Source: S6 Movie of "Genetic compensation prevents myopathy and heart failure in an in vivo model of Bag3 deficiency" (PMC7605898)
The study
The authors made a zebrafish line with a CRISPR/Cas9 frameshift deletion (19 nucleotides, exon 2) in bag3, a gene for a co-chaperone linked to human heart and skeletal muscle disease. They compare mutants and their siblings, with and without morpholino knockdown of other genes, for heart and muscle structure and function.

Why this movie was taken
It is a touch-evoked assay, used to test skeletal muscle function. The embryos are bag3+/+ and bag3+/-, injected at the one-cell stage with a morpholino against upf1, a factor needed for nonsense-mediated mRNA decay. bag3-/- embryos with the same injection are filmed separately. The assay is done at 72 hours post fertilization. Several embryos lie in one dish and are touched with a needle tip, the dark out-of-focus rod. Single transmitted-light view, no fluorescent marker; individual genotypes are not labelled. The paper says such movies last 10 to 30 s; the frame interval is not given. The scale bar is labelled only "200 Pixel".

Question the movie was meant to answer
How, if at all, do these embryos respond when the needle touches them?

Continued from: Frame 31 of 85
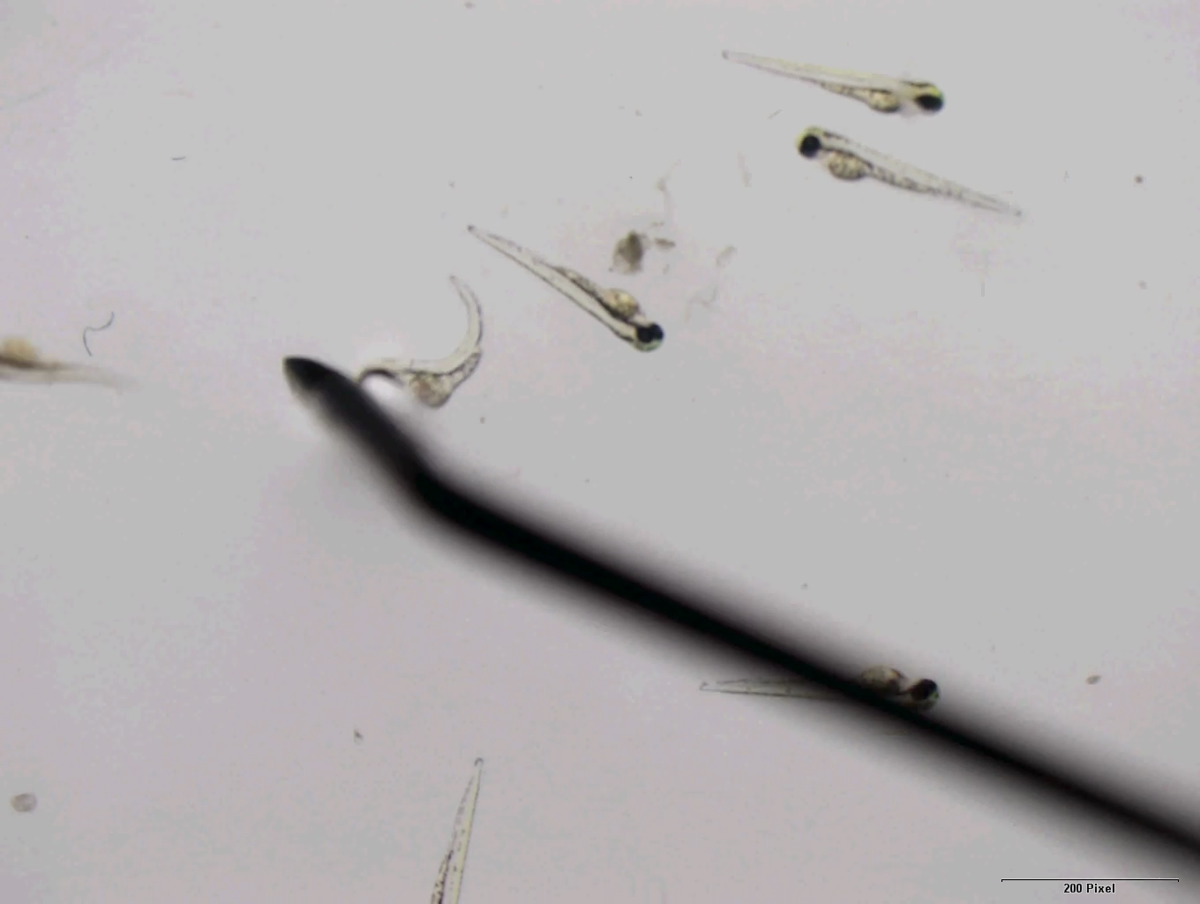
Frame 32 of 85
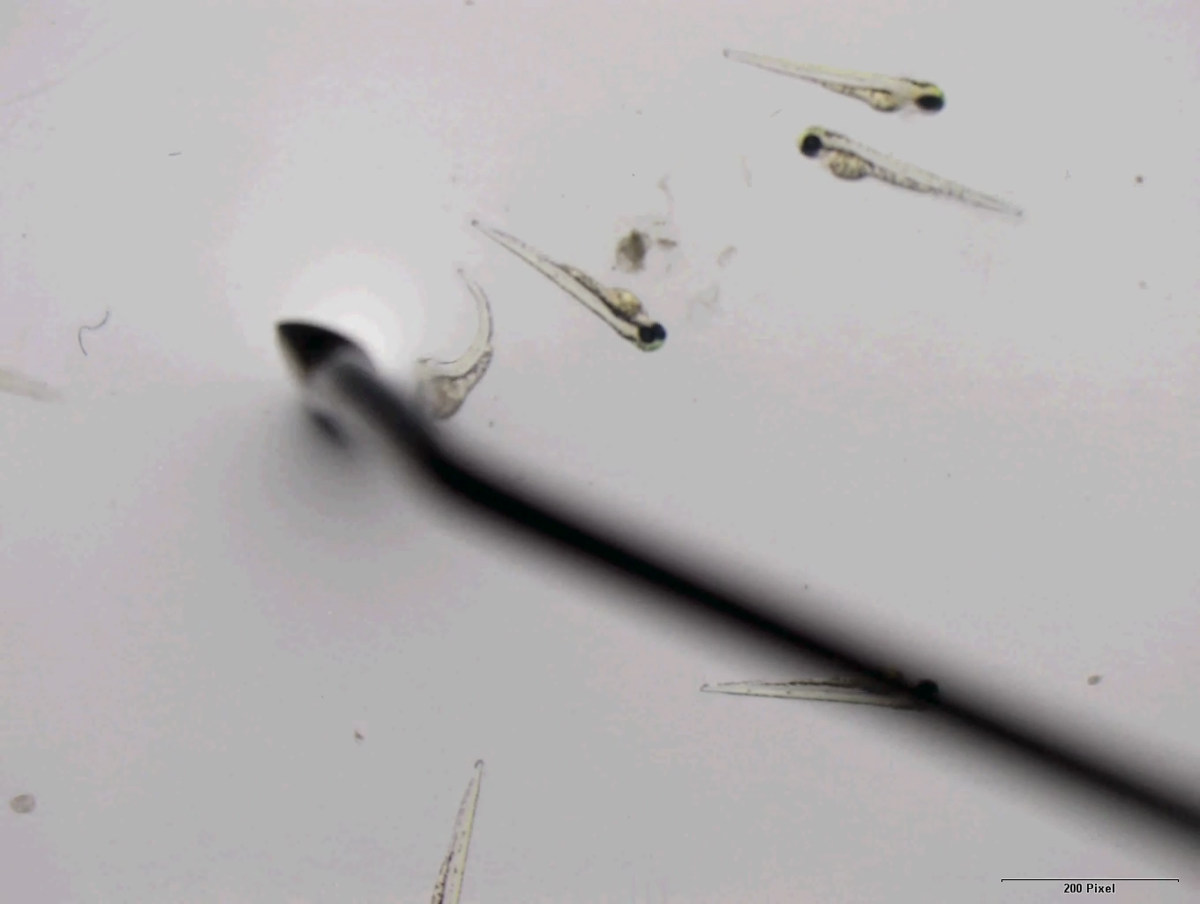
The second embryo keeps swimming after its launch, so the touch evoked a sustained bout rather than a single bend. Its yolk and front trunk have now left the view and only the faint tail tip remains, a headfirst advance of roughly a third of a body length in one interval. That is less than the launch covered, which fits a strong initial turn followed by weaker swimming or coasting as spinal motor drive wanes. The needle is now well behind it, so pushing cannot explain the advance, although water set moving by the needle could add a little. The alternating myotome bends remain unresolved.

The curved embryo's image shifts slightly away from the needle as the shaft covers its front trunk, with its dorsal flexure intact. The fixed fibre shifts too, so refraction is likelier than movement, and it launches no escape. The other embryos stay at rest, so one neighbour's swim does not visibly set them off.

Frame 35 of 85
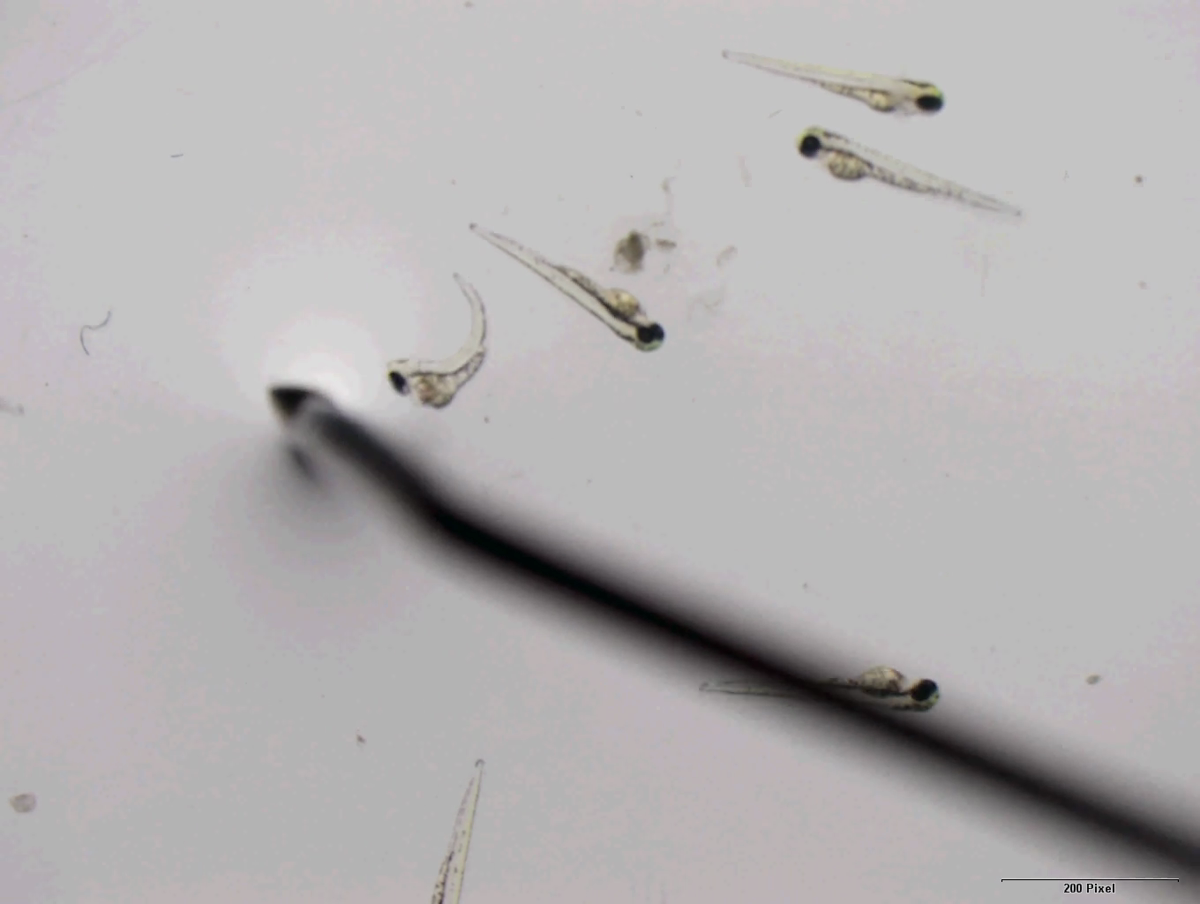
The second embryo's forward swim runs down at the edge of the view. Its tail tip advances for one more interval, so headfirst travel lasts two intervals beyond the first view of the launch. The tip then stalls at the edge and has begun to slip back into view. Motor drive to the myotomes has therefore probably ended or become weak, although the body and any small bends are hidden.

The curved embryo gives no escape as the shaft withdraws, and its head comes into view with a pigmented eye. Its trunk keeps the same dorsal flexure through every frame, which further supports a fixed axis defect over a held contraction. Its slight apparent drift is probably the image relaxing as the needle leaves, because the fixed fibre is still displaced as well. The tip has not clearly touched it, so its touch response remains untested.

The embryo beneath the shaft keeps its place as its yolk and head are uncovered, and the others, including the first swimmer, stay at rest.

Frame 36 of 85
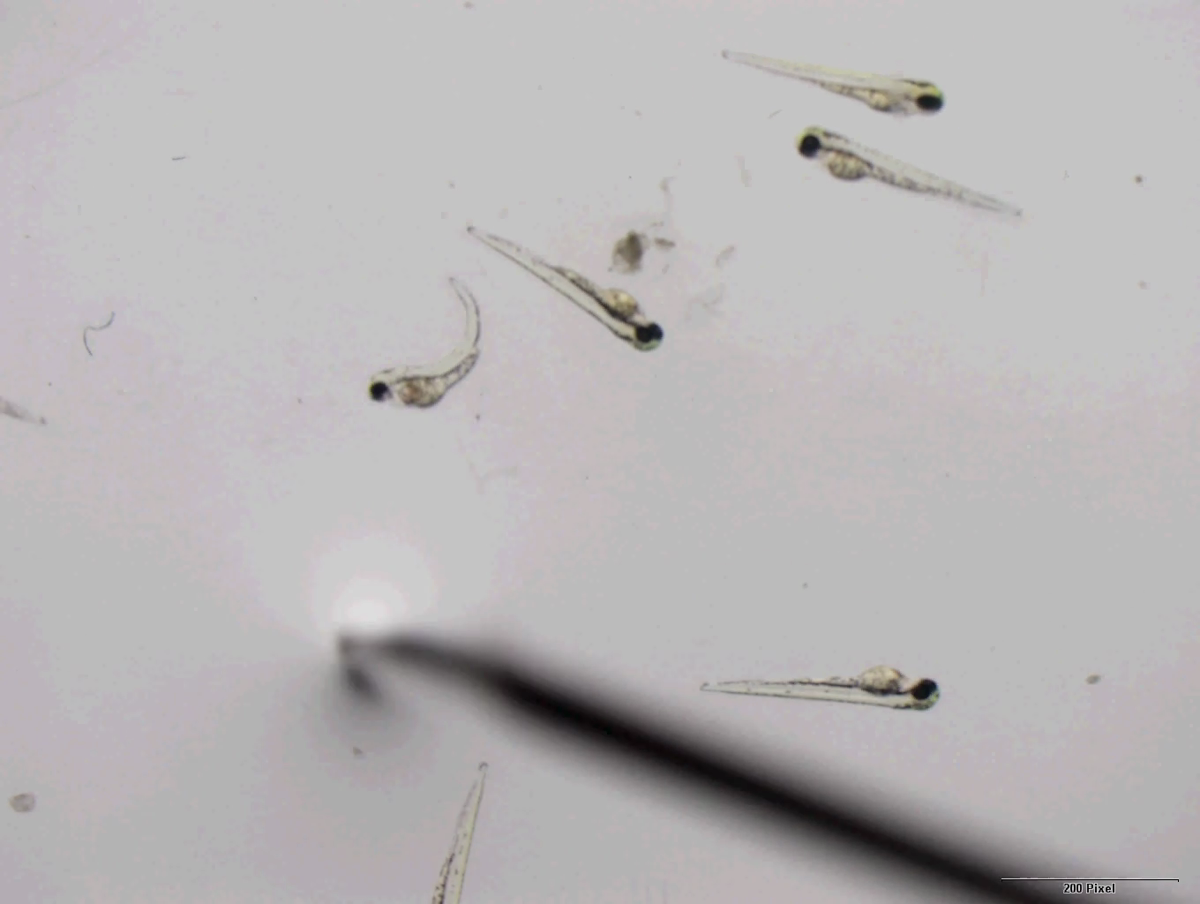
The second embryo's escape bout has probably ended. Its tail tip slips farther back into view at the edge where it left, by more than the image shift of the nearby fixed fibre, so the animal has moved slightly tail-first or its tail has swung. Alternating myotome waves normally drive a larva headfirst, so backward movement fits a coasting body, perhaps carried by water that the retreating needle draws along. A small tail bend is still possible with the rest of the body out of view.

The curved embryo shows its front end clearly again and lies within about two hundredths of a body length of where it lay before the needle came, once the dish shift is allowed for. Its earlier apparent shifts were therefore almost wholly refraction. Its unchanged dorsal flexure again favours a fixed axis defect, and no swim follows.

The embryo freed from under the shaft lies straight and unmoved, with a well-formed trunk and yolk. The needle now nears the first swimmer's tail without clearly touching it, and that animal rests, so its response to a repeat touch remains untested.

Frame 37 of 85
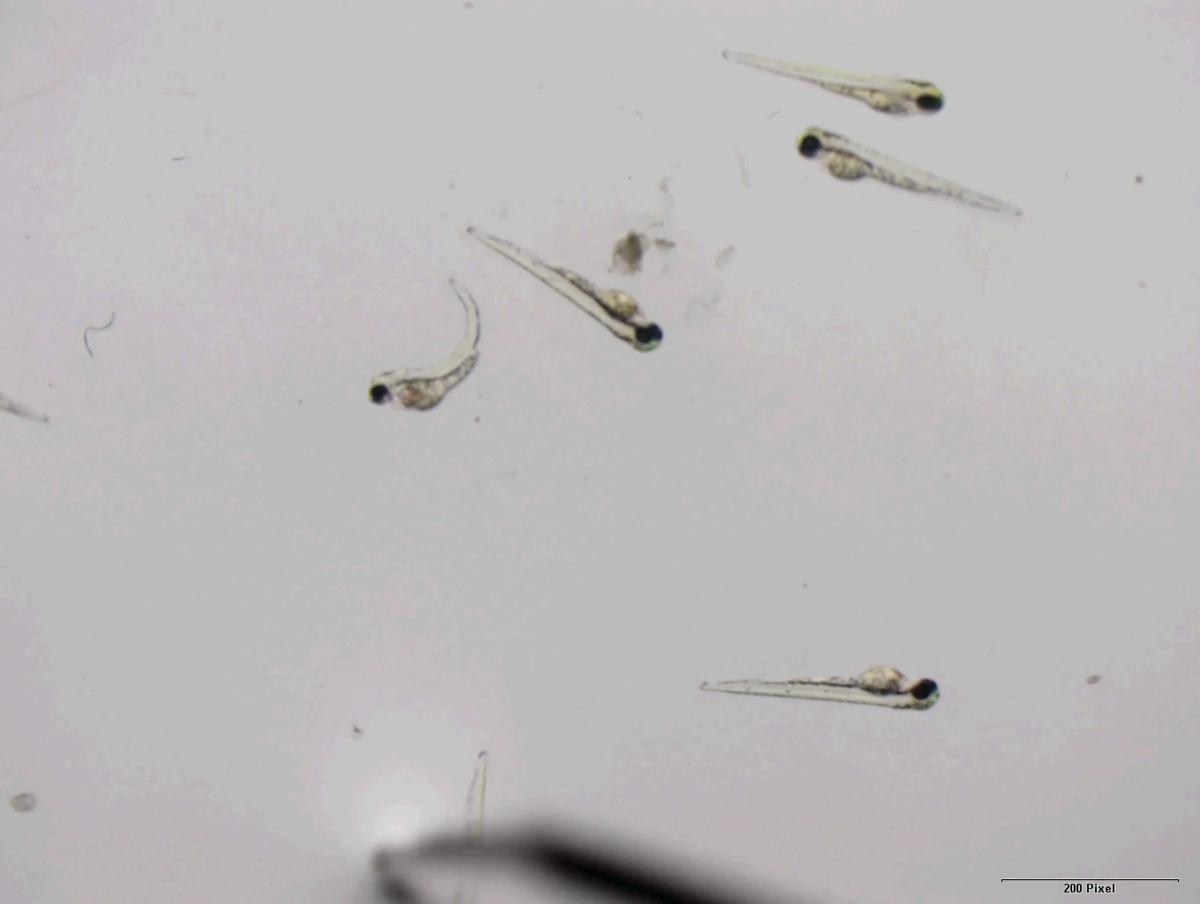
The first swimmer is now being approached for a repeat touch, but it has not launched a second escape. The needle has swept headward and its shaft now crosses the hind trunk, with the tip just beside the body. The tail tip slips slightly tailward and the visible trunk looks a little more upright. An escape should carry the animal headfirst or bend it sharply. A small particle nearby shifts tailward too, having shifted the opposite way one frame earlier when the needle was on its other side. Refraction by the bent water surface, perhaps with some displaced water, explains both. A small one-sided myotome contraction is still possible, because the front of the body is out of view.

Contact is not certain, since the out-of-focus shaft may lie above the trunk. Only this one frame follows the approach, so it says nothing yet about fatigue or habituation after the first bout.

The second embryo's tail tip barely moves at the edge of view, consistent with its bout having ended. The curved embryo keeps its flexure, and the others rest.

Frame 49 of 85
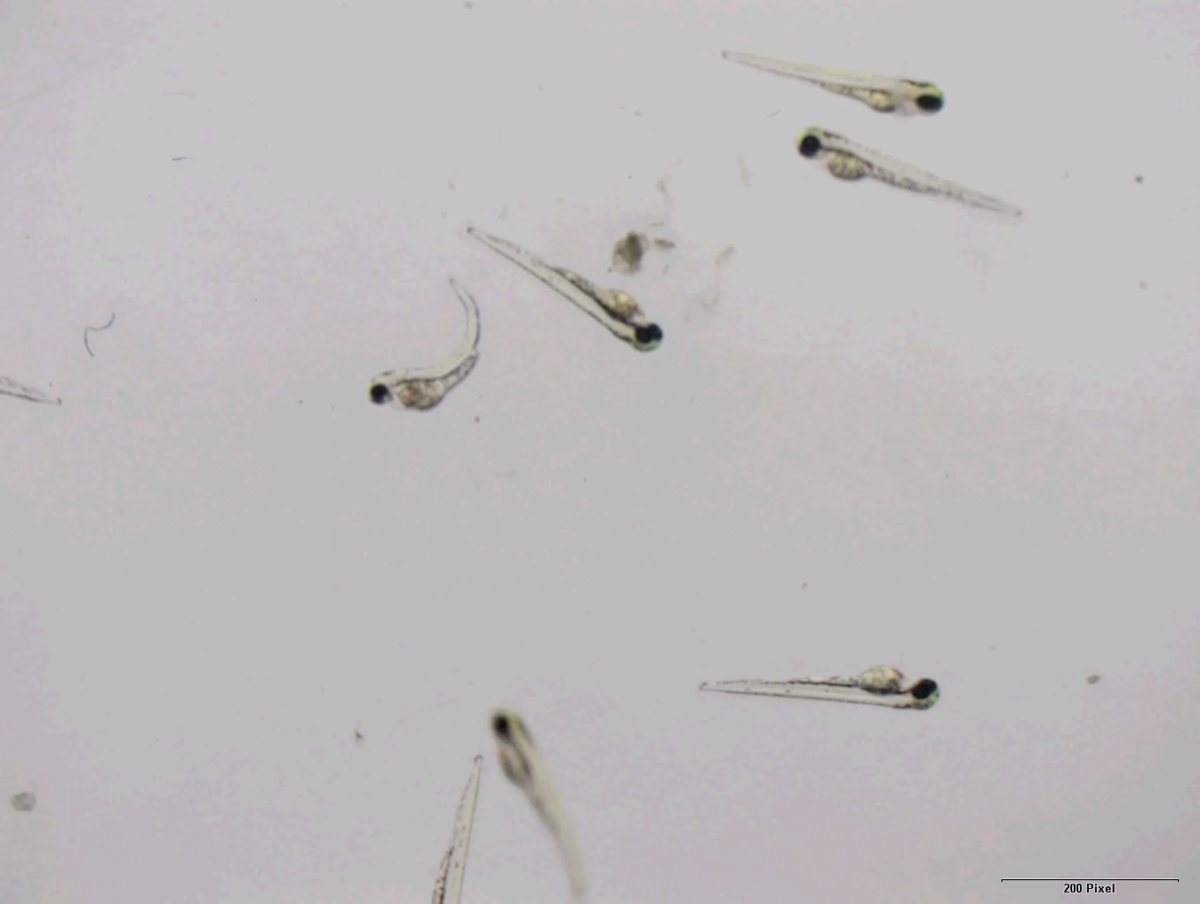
An eighth embryo swims in headfirst from outside the view, adding a third animal whose trunk muscle can drive swimming. It is absent two frames earlier and then lies beside the first swimmer's tail with its trunk gently curved, while the tails of both earlier swimmers remain visible. Its soft outline, with the eye still round, suggests it is swimming above the resting animals. The needle is out of view, so the trigger could be an unseen touch, a water disturbance or spontaneous motor drive, and this bout cannot be scored as touch-evoked.

The first swimmer launches no second escape. Its trunk regains its earlier tilt once the needle withdraws and then holds still, so the change under the needle was probably optical. Without certain contact, that does not show fatigue or habituation.

The second embryo's tail first slides a little out of view, then creeps tailward again and comes into focus. This slow motion without visible tail beats fits an animal drifting and settling after its bout. The curved embryo's unchanged flexure with the needle gone again favours a fixed axis defect.

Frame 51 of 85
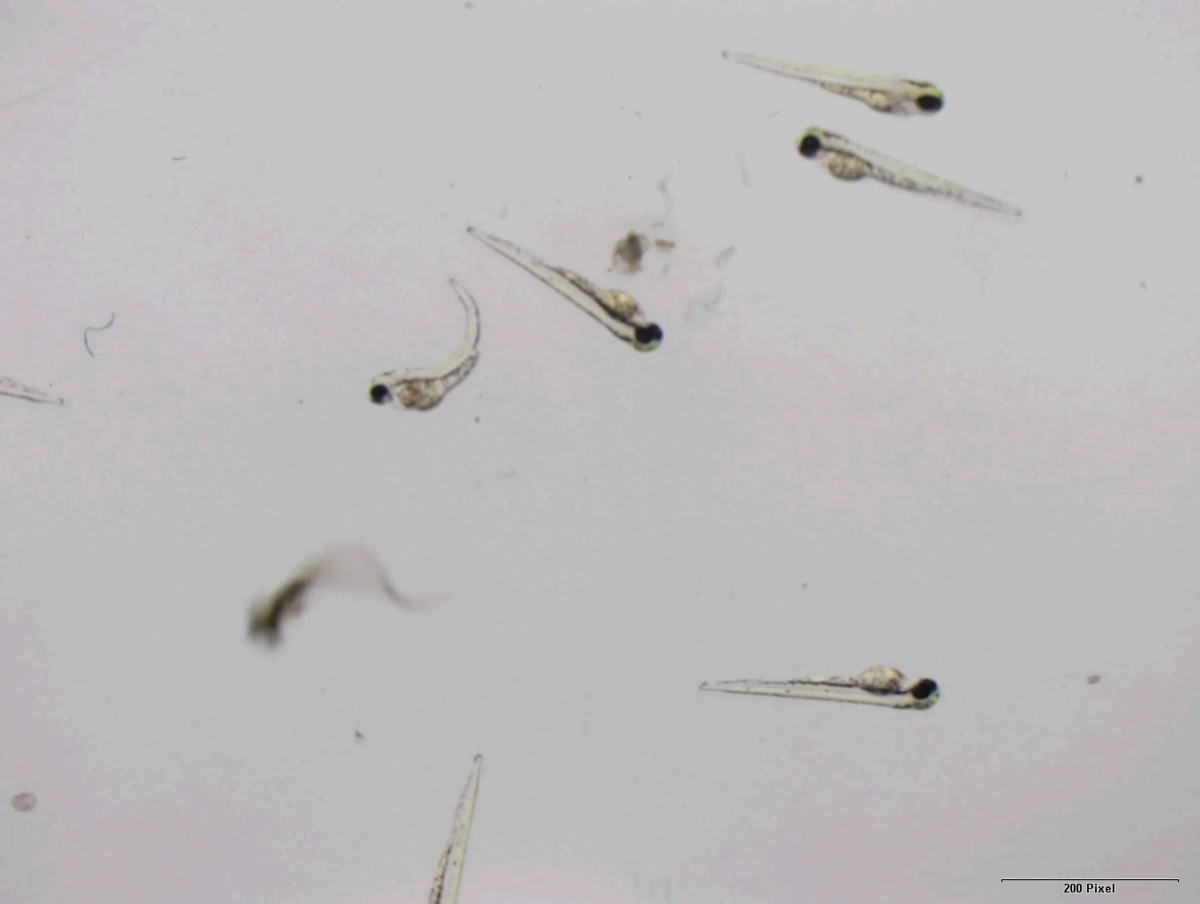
The eighth embryo drives a sharp turn with its own trunk muscle, the clearest active bending in the movie so far. It first advances about half a body length with its body nearly straight, as in a glide or a weak stroke. In the next interval its head covers most of a body length and swings left by roughly a right angle, while the mid-trunk arches and the tail end curves the opposite way. Opposing bends along one body fit left and right myotomes contracting in a wave toward the tail, and no needle is nearby to bend it. Motion blur may merge several tail positions, so beat rate and bend depth cannot be read.

The speed-up after the straighter phase suggests renewed motor drive rather than coasting, perhaps a continuing escape or a second bout. The original trigger remains unseen.

The other embryos launch no swim, and the curved one keeps its flexure.

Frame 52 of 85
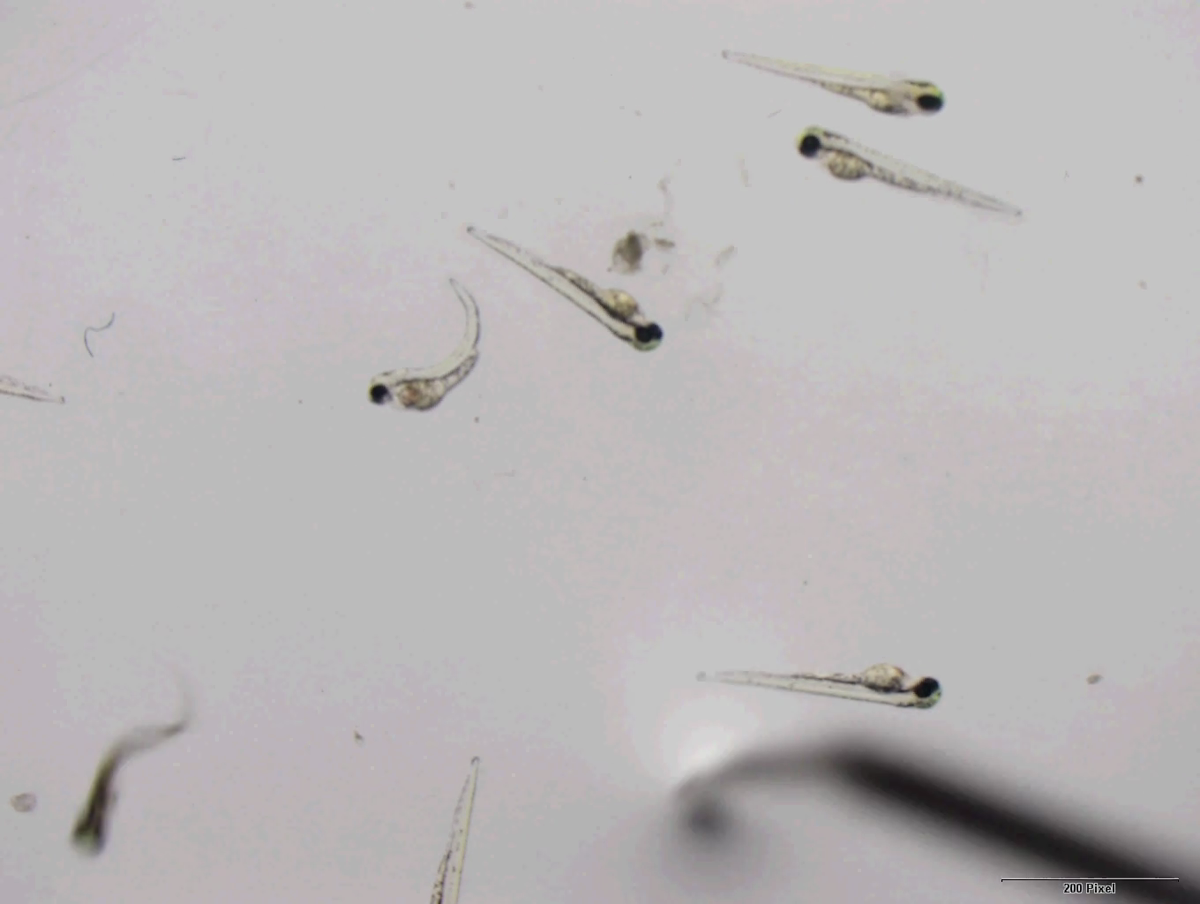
The eighth embryo keeps swimming, advancing headfirst by slightly more than a body length in one interval, so its trunk muscle sustains thrust after the sharp turn. Its front half is now straighter while the hind trunk and tail still carry opposing bends. This fits myotome contractions travelling tailward, with the stiffer front held on course, although several tail beats may fall between frames. The speed matches or exceeds that of the turn, which argues against coasting and for continued spinal motor drive. The needle has only just returned, far from this animal, so it cannot be pushing it, and the trigger remains unseen.

The needle tip now lies near the tail of the straight embryo resting apart from the others. That embryo's tail seems to shift slightly away while its head stays put, which the water surface bent by the needle, or displaced water, could explain. Contact is not visible, so its touch response is still untested. The others stay at rest.

